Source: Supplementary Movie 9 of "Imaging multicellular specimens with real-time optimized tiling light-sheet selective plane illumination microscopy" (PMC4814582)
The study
The authors build a light-sheet microscope that tiles a small, thin light sheet across the image plane, and test how well it images live multicellular specimens (C. elegans and zebrafish embryos) in 3D at subcellular resolution.

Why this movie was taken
It is a test of live two-colour imaging over time. One early C. elegans embryo, strain OD95, was dissected from an adult and imaged in water at 20 °C on a coated coverslip. It expresses GFP::PLC∂PH (cell membrane; appears green) and H2B::mCherry (histone, marks nuclei and chromosomes; appears in a purple-red-yellow colour scale). Both panels are volume renderings of the same embryo from two orthogonal directions: left, lateral view; right, axial view. One 3D stack was taken every 30 s, with a Bessel light sheet tiled at three positions. Stack number and time are printed at lower left, running from 0.0 to 83.0 min. Scale bar 10 µm.

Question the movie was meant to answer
Can cell outlines and nuclei be followed in 3D throughout the embryo over this period, how does image quality hold up, and what do the cells do in shape, position and division?

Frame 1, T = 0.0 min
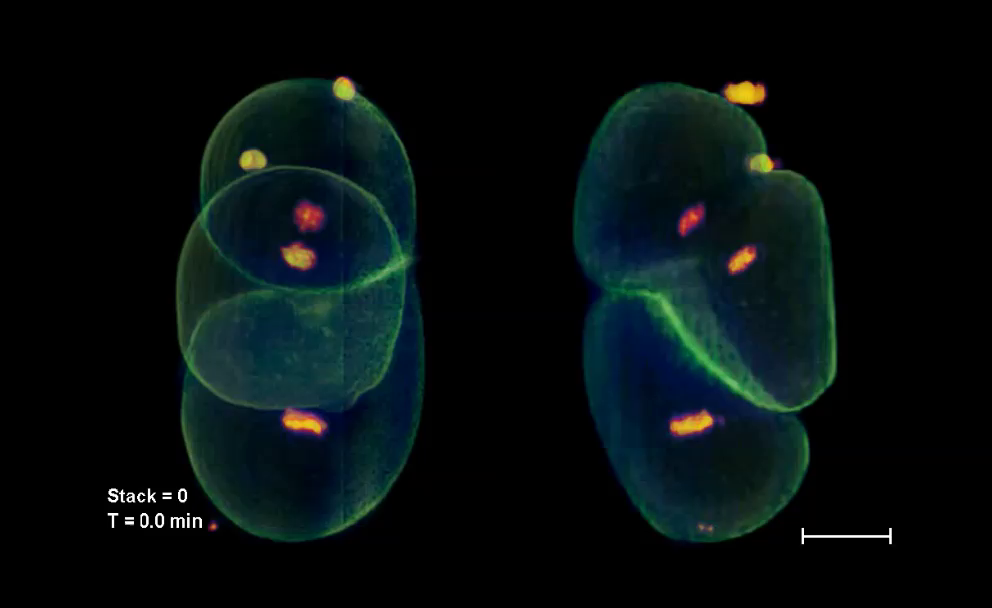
This early C. elegans embryo is passing from two cells to four, with its larger anterior cell, AB, dividing ahead of its posterior sister, P1. The first, asymmetric cleavage gives AB and P1 different sizes, cell-cycle timing and fates: AB makes much of the ectoderm and pharynx, while P1 founds the EMS and germline lineages. The PH-domain probe binds PI(4,5)P2 in the plasma membrane, and H2B::mCherry marks chromatin, so together they report cell shape and mitotic stage. Imaging every 30 s for 83 min tests whether these rapid, patterned divisions can be followed in 3D.

AB appears to be in late anaphase: two parallel chromatin bars lie about 7 µm apart, and a deep notch separates the future ABa and ABp. No bright membrane runs between the bars, so its furrow is probably still closing. Its division axis is already skewed, pushing one daughter over P1, as expected in a confining eggshell. P1 still holds one compact plate across its long axis, consistent with metaphase and the usual lag of about two minutes. The AB–P1 contact is bright because two membranes are pressed together. Two compact chromatin bodies at the opposite end from P1 are most likely polar bodies, marking the anterior.

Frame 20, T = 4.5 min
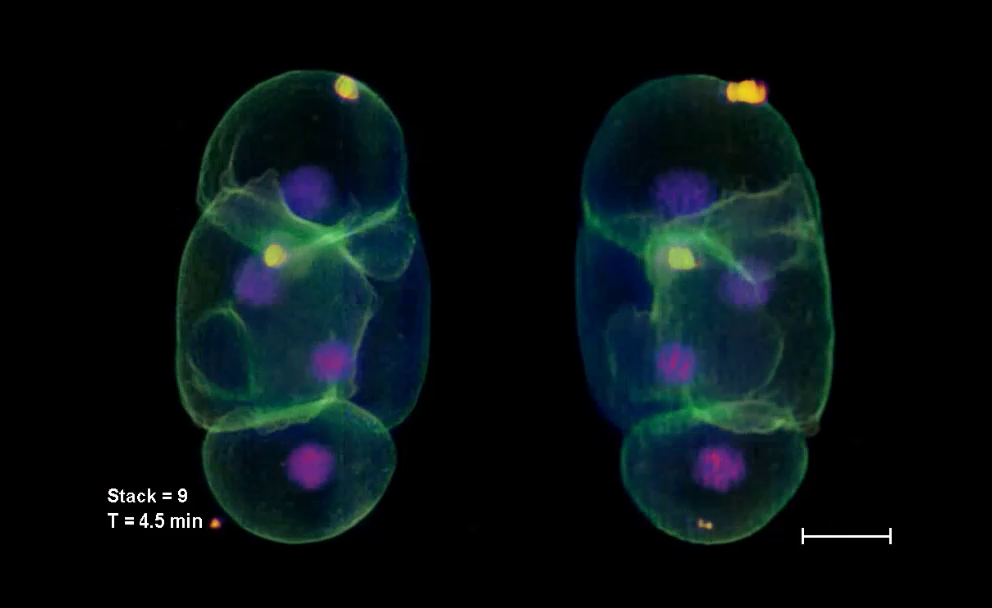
P1 completes its division, so the embryo reaches four cells: ABa at the anterior, ABp and EMS side by side in the middle, and the smaller P2 at the posterior. P1's chromatin plate had split by 0.5 min, and a membrane separated EMS from P2 by 2.0 min. The smaller P2 is consistent with the unequal division that sets germline fate apart. AB's furrow also closed early, as membrane appeared between its daughters' chromatin.

H2B now spreads through rounded, dimmer nuclei as chromosomes decondense. EMS and P2 trail the AB daughters by roughly 2–2.5 min and remain more compact, fitting P1's slower cycle.

The AB furrow probably carried one polar body inward: it moved from the surface notch to the ABa–ABp contact, while the other stayed at the anterior surface. From about 2 min, thin, irregular membrane sheets spread at the contact edges, probably lamellipodia-like protrusions extending over neighbouring cells, though the rendering does not show which cell makes each.

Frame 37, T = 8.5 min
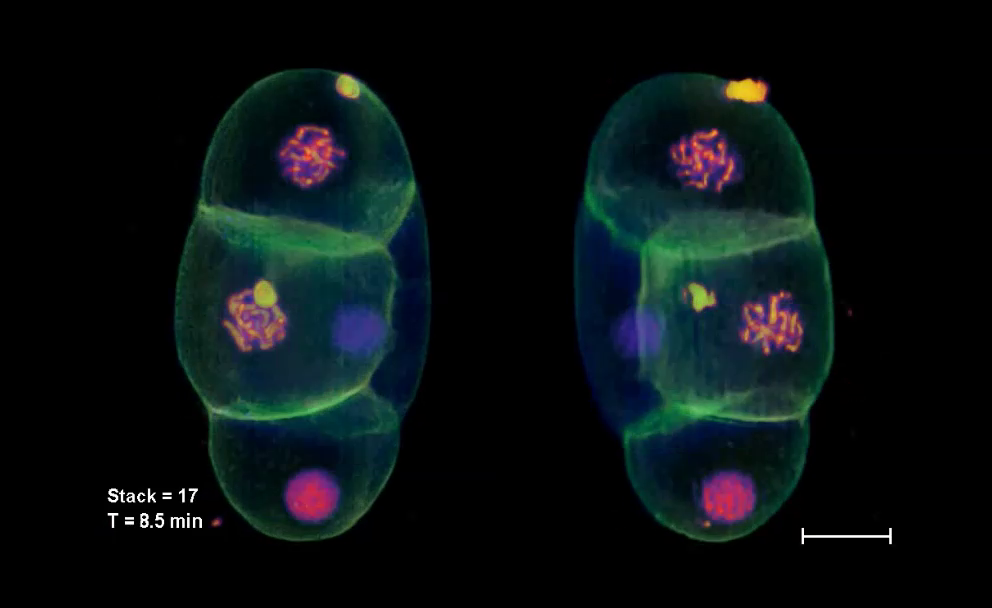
ABa and ABp enter their next mitosis together. Their diffuse H2B signal becomes grainy by about 6.5–7.5 min and resolves into bright, separate threads by 8.5 min, consistent with prophase condensation. In early embryos, cycles lack obvious gap phases, so replication was probably compressed into this short interphase. EMS stays diffuse and P2 is brighter but smooth, so neither shows chromosome threads; the P1 lineage still lags.

The nuclei reposition by about 4 µm: ABa's and ABp's move away from their shared contact, and EMS's moves anteriorly, probably through centrosomal microtubules centring them. P2's moves posteriorly, away from EMS.

The ragged membrane sheets retreat or merge into smoother, straighter contacts, probably as protrusive activity falls and cortical tension rises toward mitosis. The internal polar body now lies well behind the ABa–ABp contact. ABp has probably engulfed it, although it could sit at the ABp–EMS interface; the axial view separates it from ABp's chromosomes.

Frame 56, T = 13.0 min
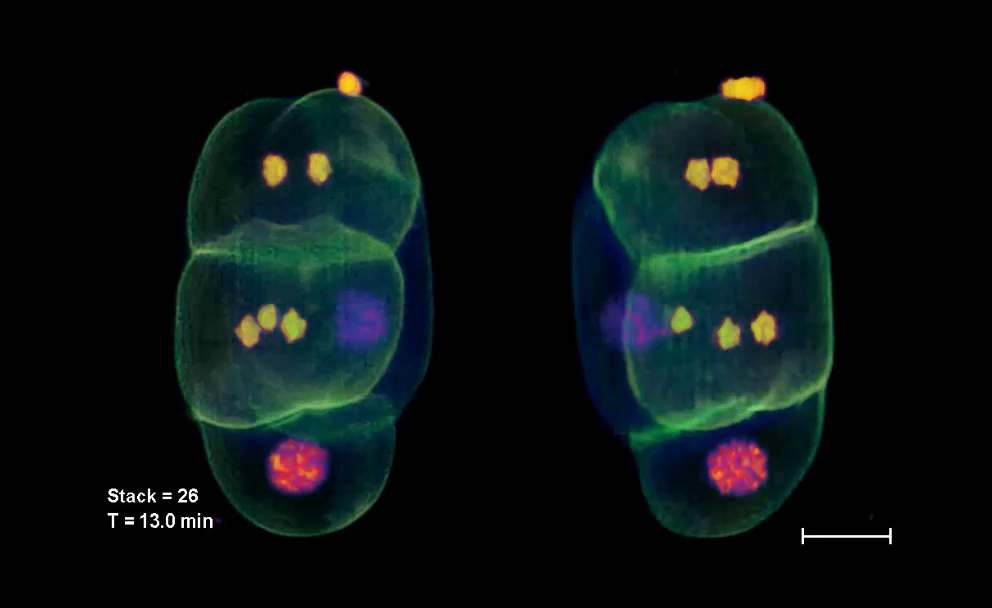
ABa and ABp complete metaphase and separate their chromosomes in near-synchrony. Their threads thicken, gather by 11 min and form plates by 11.5–12 min, seen as thin bars from one side and discs from the other. By 13 min each cell has two compact chromatin masses about 6 µm apart, probably after cohesin cleavage and spindle elongation. Congression took minutes; separation took at most one.

Combining the views, both axes run across the embryo's length, and ABp's is roughly perpendicular to the ABp–EMS direction. This fits the known left–right divisions. ABa's paired anterior lobes show furrowing has begun, while one lobe in each AB cell shifts along the long axis, probably the start of the chiral, actomyosin-driven skew.

H2B becomes grainy in EMS and clumped in P2, consistent with early condensation and continued lag. P2's nucleus shifts about 3.5 µm toward EMS, reversing its earlier movement, probably through centrosome positioning before division.

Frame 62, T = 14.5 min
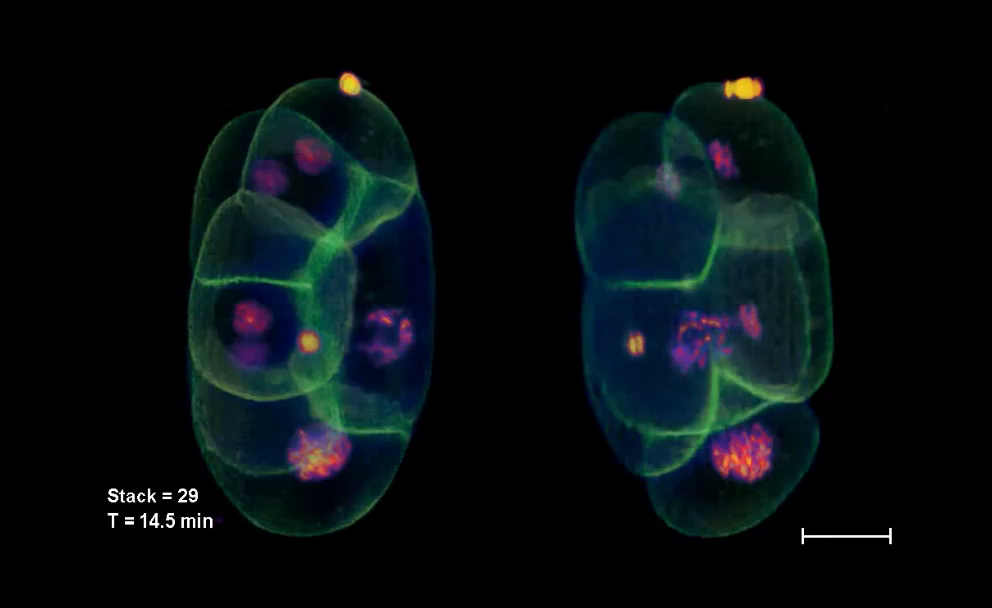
ABa and ABp complete cytokinesis, making a six-cell embryo with two AB daughter pairs, EMS and P2. Their notches deepen at 13.5 min, and membrane partitions appear by 14.0 min. Chromatin stays compact until then, but by 14.5 min forms larger, dimmer nuclei, consistent with mitotic exit and decondensation.

Both division axes skew the same way: sister chromatin masses that began nearly level end about 2.5–4 µm apart along the long axis. The leading daughters lie on the same side, consistent with the known anterior shift of ABal and ABpl. In other work, chiral actomyosin flow drives this first visible left–right asymmetry.

EMS moves about 8 µm across the axial view to lie between the ABp daughters, probably as spreading AB cells roll the embryo within its shell. Its H2B resolves into peripheral threads, and P2's into denser threads, consistent with advancing prophase. The internal polar body stays compact and appears to travel with the posterior ABp daughter, supporting engulfment.

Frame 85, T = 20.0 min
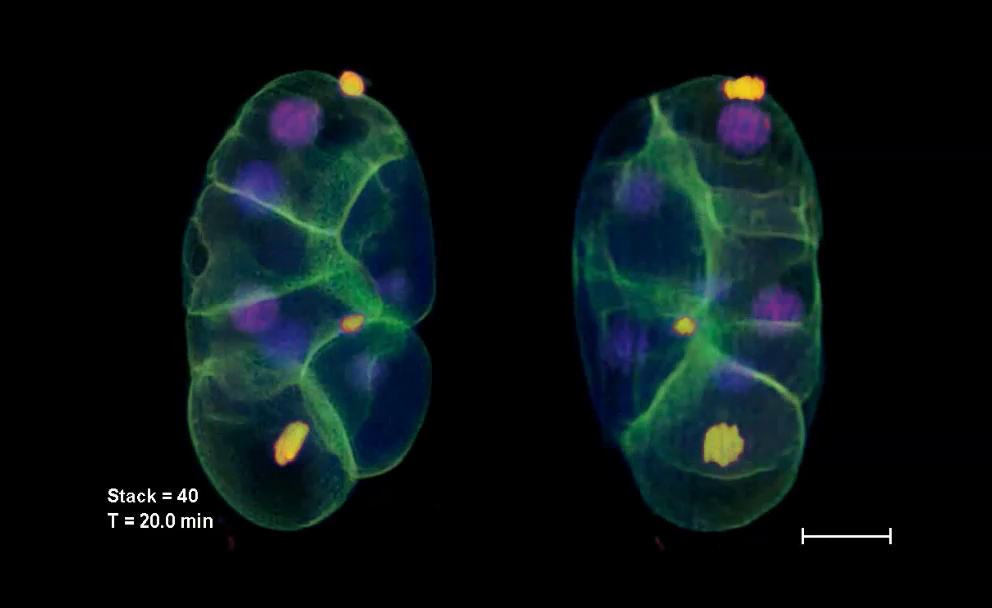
EMS divides along the embryo's long axis, producing a seven-cell stage with presumptive MS anterior and E posterior beside P2. Its chromosomes form a plate by 15.5 min and split by 16.5 min; the sister sets separate to roughly 4–5 µm by 17.0 min. A ventral furrow indents by 18.0 min, a partition is clear by 19.0 min, and H2B dims as the nuclei decondense. In other work, Wnt/Src signals from P2 orient this spindle and specify E as the gut founder.

P2, EMS's sister, still resolves individual rod-shaped chromosomes at 17–18 min, gathers them into a plate by about 19.0 min and holds it, tight and unsplit, at 20.0 min, 3.5 min after EMS's split. This lag fits the germline's slower cycle, probably from unequal cell-cycle regulators and stronger checkpoints. Its plate is edge-on laterally and disc-like axially, so the coming division should be oblique within the dorsoventral plane.

The four AB granddaughters are in interphase, with enlarging, diffuse nuclei. Membrane ruffles and rimmed openings return, supporting cell-cycle-linked protrusive activity. The internal polar body shifts toward the EMS-daughter junction, so the frames alone leave its host less certain; in other work AB cells normally engulf the second polar body (PMC11581207).

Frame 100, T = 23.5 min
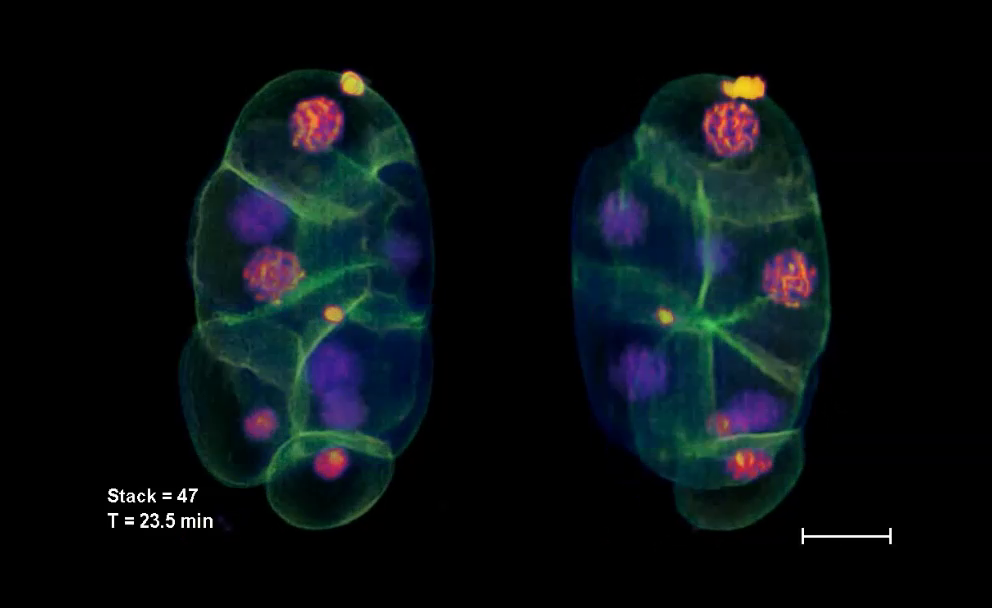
P2 divides unequally, making an eight-cell embryo with a larger C cell dorsally and a small germline cell, P3, ventrally beside E. Its sister plates part by 20.5 min, reach about 5 µm apart at 21.0 min and 9 µm by 23.5 min. A partition encloses the bulging P3 by 22.0 min, and by 23.5 min both chromatin masses dim and begin rounding up. The oblique axis predicted earlier is borne out, and anaphase trails EMS's by about 4 min. In other work, polarity reverses in P2, placing the germline daughter next to the gut precursor.

The AB granddaughters approach their next mitosis. H2B turns grainy by 22.5 min and forms bright threads by 23.5 min in one ABa and one ABp daughter, indicating prophase. Their sisters look dimmer and smoother, probably partly because they lie deeper, so a true lag is uncertain. MS and E remain in interphase. Their ventral notch smooths as they probably press together and E shifts posteriorly among its neighbours.

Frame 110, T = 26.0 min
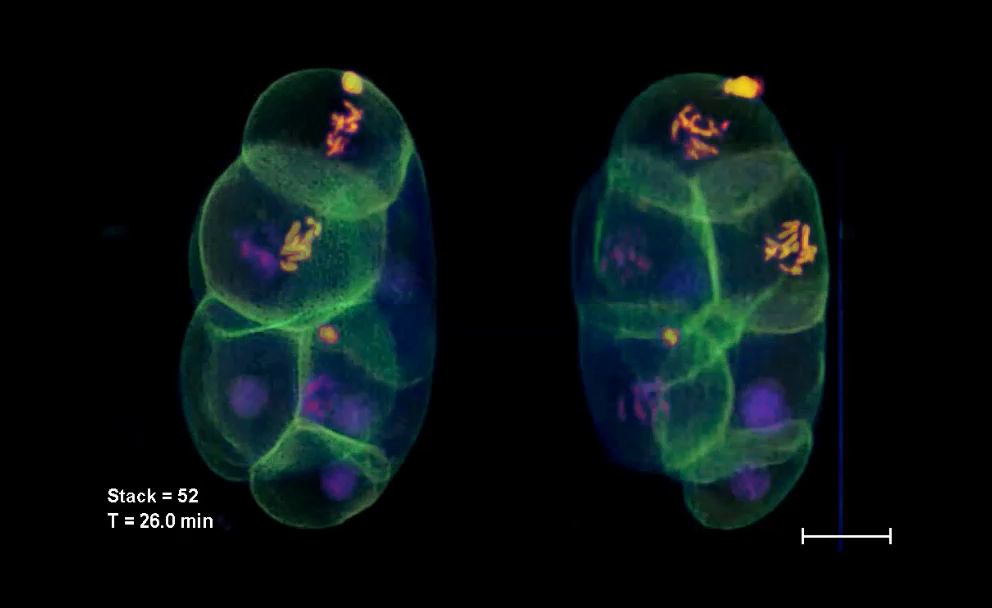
All four AB granddaughters advance from prophase into prometaphase. Their threads thicken into separate rods by about 25 min. By 26.0 min the nucleoplasmic H2B haze and round nuclear outlines have faded, suggesting nuclear envelope breakdown. The deeper pair also resolves chromosomes from 24.5–25 min, so any lag is small; much of their dimness was probably depth. In the two nearer cells, the chromosomes narrow toward plates in the lateral view while spreading as open rosettes axially, consistent with spindle capture and congression. These two chromosome groups also shift by roughly 4–5 µm when both views are combined, probably as spindles are centred.

These cells round up and bulge against their neighbours. Ragged membrane edges give way to smooth, curved contacts, and the rimmed ventral opening closes, probably through rising mitotic cortical tension. This supports the earlier link between protrusion and cell cycle.

C and P3 finish decondensing into dim, round nuclei, C's moving anteriorly and P3's posteriorly, probably by centrosomal positioning. MS and E remain in interphase, lagging the AB lineage.

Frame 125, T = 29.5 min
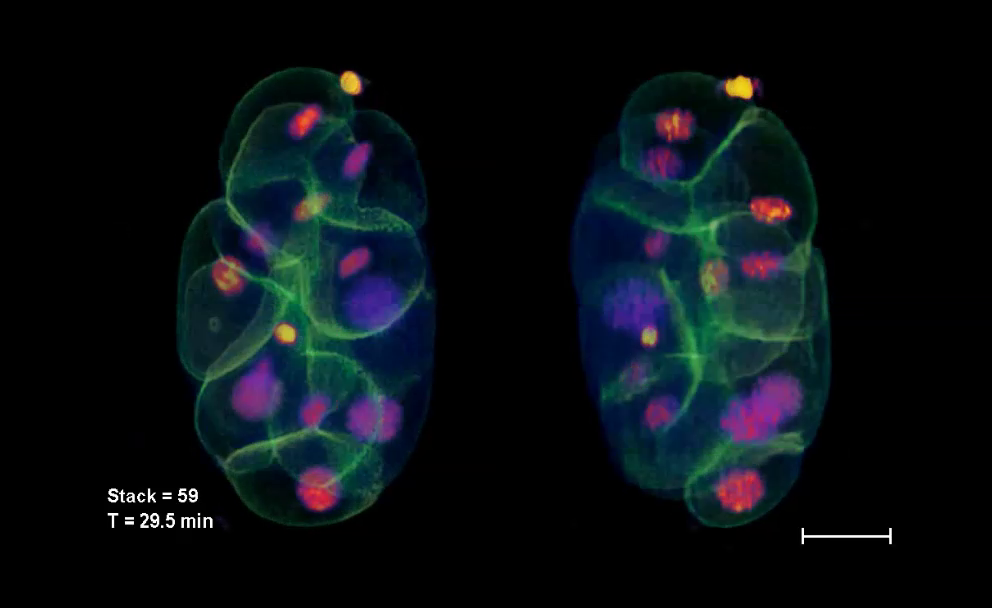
All four AB granddaughters divide within about a minute of each other, taking the embryo to twelve cells: eight AB descendants plus MS, E, C and P3. Chromosomes gather into rosettes, then into tight plates by 27.0–27.5 min; the deeper cells lag by no more than one or two stacks. Sister sets part by 28.0 min in at least three cells and reach 6–7 µm apart by 29.0 min, the speed expected from spindle elongation. The axes are oblique to one another, so daughters spread over several sides of the embryo.

Furrows pinch the rounded cells by 29.0 min, and by 29.5 min membranes separate most sisters. H2B dims and blurs, consistent with decondensation. Such tight synchrony probably reflects shared cell-cycle timing inherited by equal-sized AB sisters.

The internal polar body moves about 5 µm dorsally, probably carried by the rearranging cells. MS and E stay in interphase with enlarged nuclei, consistent with ongoing growth and DNA replication; C and P3 remain undivided.

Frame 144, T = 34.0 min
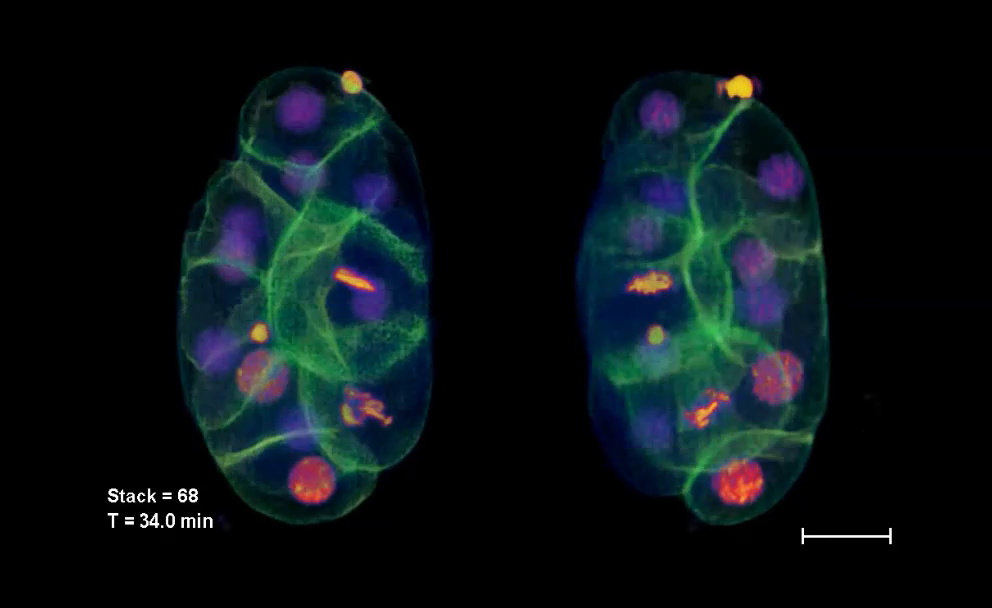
MS and E enter mitosis while the eight AB descendants rest in interphase, so the embryo stays at twelve cells. H2B in both turns grainy by 31.0 min and threadlike by 32.5 min. MS then congresses quickly, with a rough plate at 33.5 min and a tight one at 34.0 min, whereas E's chromosomes are still scattered in prometaphase. E therefore trails by perhaps a minute, fitting its known slower clock. MS's plate is a bar across the embryo in both views, so its division should run roughly anteroposteriorly.

C becomes speckled and P3 brighter and granular by 33.5–34.0 min, suggesting early condensation and preserving the lineage order: AB, then MS/E, then C and P3.

The AB daughters' compact chromatin expands into dim, round nuclei. The cells lose their mitotic bulges, ragged edges reappear dorsally and surface notches smooth, again consistent with relaxed cortical tension and spreading. The internal polar body moves about 3 µm farther dorsally, probably carried by these cells.

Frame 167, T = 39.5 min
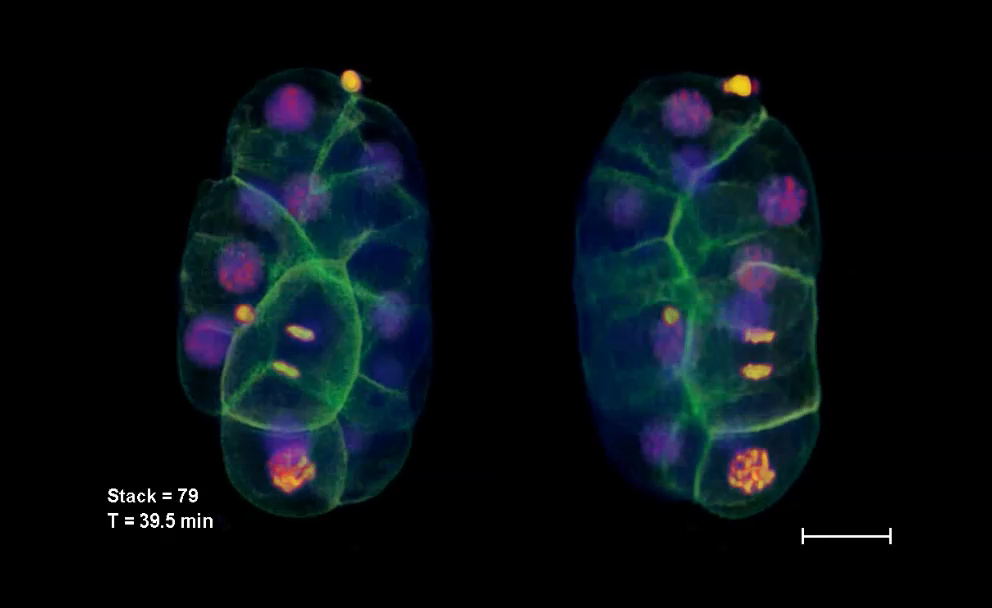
MS and E divide in turn, making fourteen cells, while C starts separating its chromosomes and P3 still waits. MS's sister sets have parted by 34.5 min; E's chromosomes are only forming a plate at 35.0 and part by 36.0 min, so E trails MS by about 1.5 min, in the predicted order. Both pairs separate mainly along the long axis and dim within about 1.5 min as they decondense. A membrane appears between E's presumptive daughters, the start of the gut lineage; the MS partition is harder to resolve.

C resolves chromosome threads at 36.0 min, congresses by 38.5 min, splits by 39.0 min, and by 39.5 min has two plates about 4 µm apart, with no furrow evident. It rounds into a large, smooth oval, supporting mitotic cortical tension, and its chromosomes shift roughly 4 µm, probably through spindle centring. P3 condenses slowly into thick chromosomes, still clustered like late prophase, preserving the germline lag.

Several AB nuclei brighten and turn grainy, suggesting early condensation before their next synchronous round.

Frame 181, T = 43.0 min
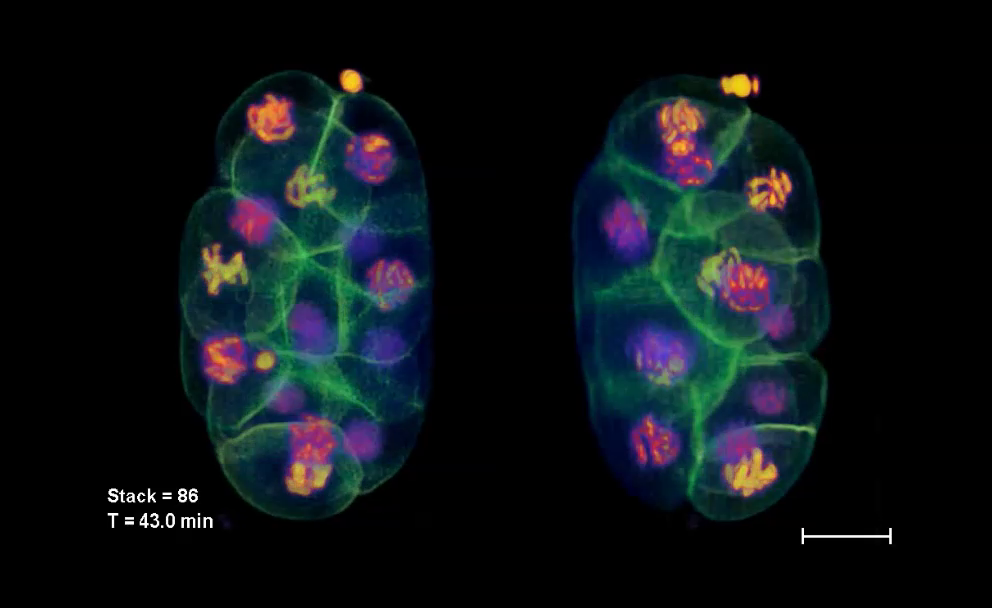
C completes its division, taking the embryo to fifteen cells. A notch indents its free surface by 40.5 min, membrane separates the daughters by about 41 min, and the sister chromatin masses move from 4 to over 8 µm apart. H2B dims abruptly around 41 min, then fills small round nuclei, consistent with rapid decondensation.

The eight AB cells enter mitosis together, but less tightly than before. At least two show freed rod-shaped chromosomes by 42.5 min, suggesting envelope breakdown, roughly 16 min after the previous round's; several others still hold threads within round nuclei. Depth exaggerates but probably does not explain all this spread. The anterior C daughter appears narrowed between swelling AB neighbours.

P3 broadens, and its thick chromosomes loosen without forming a plate, suggesting slow prophase–prometaphase progression. MS, E and C daughters remain in interphase. The internal polar body moves about 5 µm posteriorly and now lies beside a posterior AB nucleus in both views, again favouring an AB host.

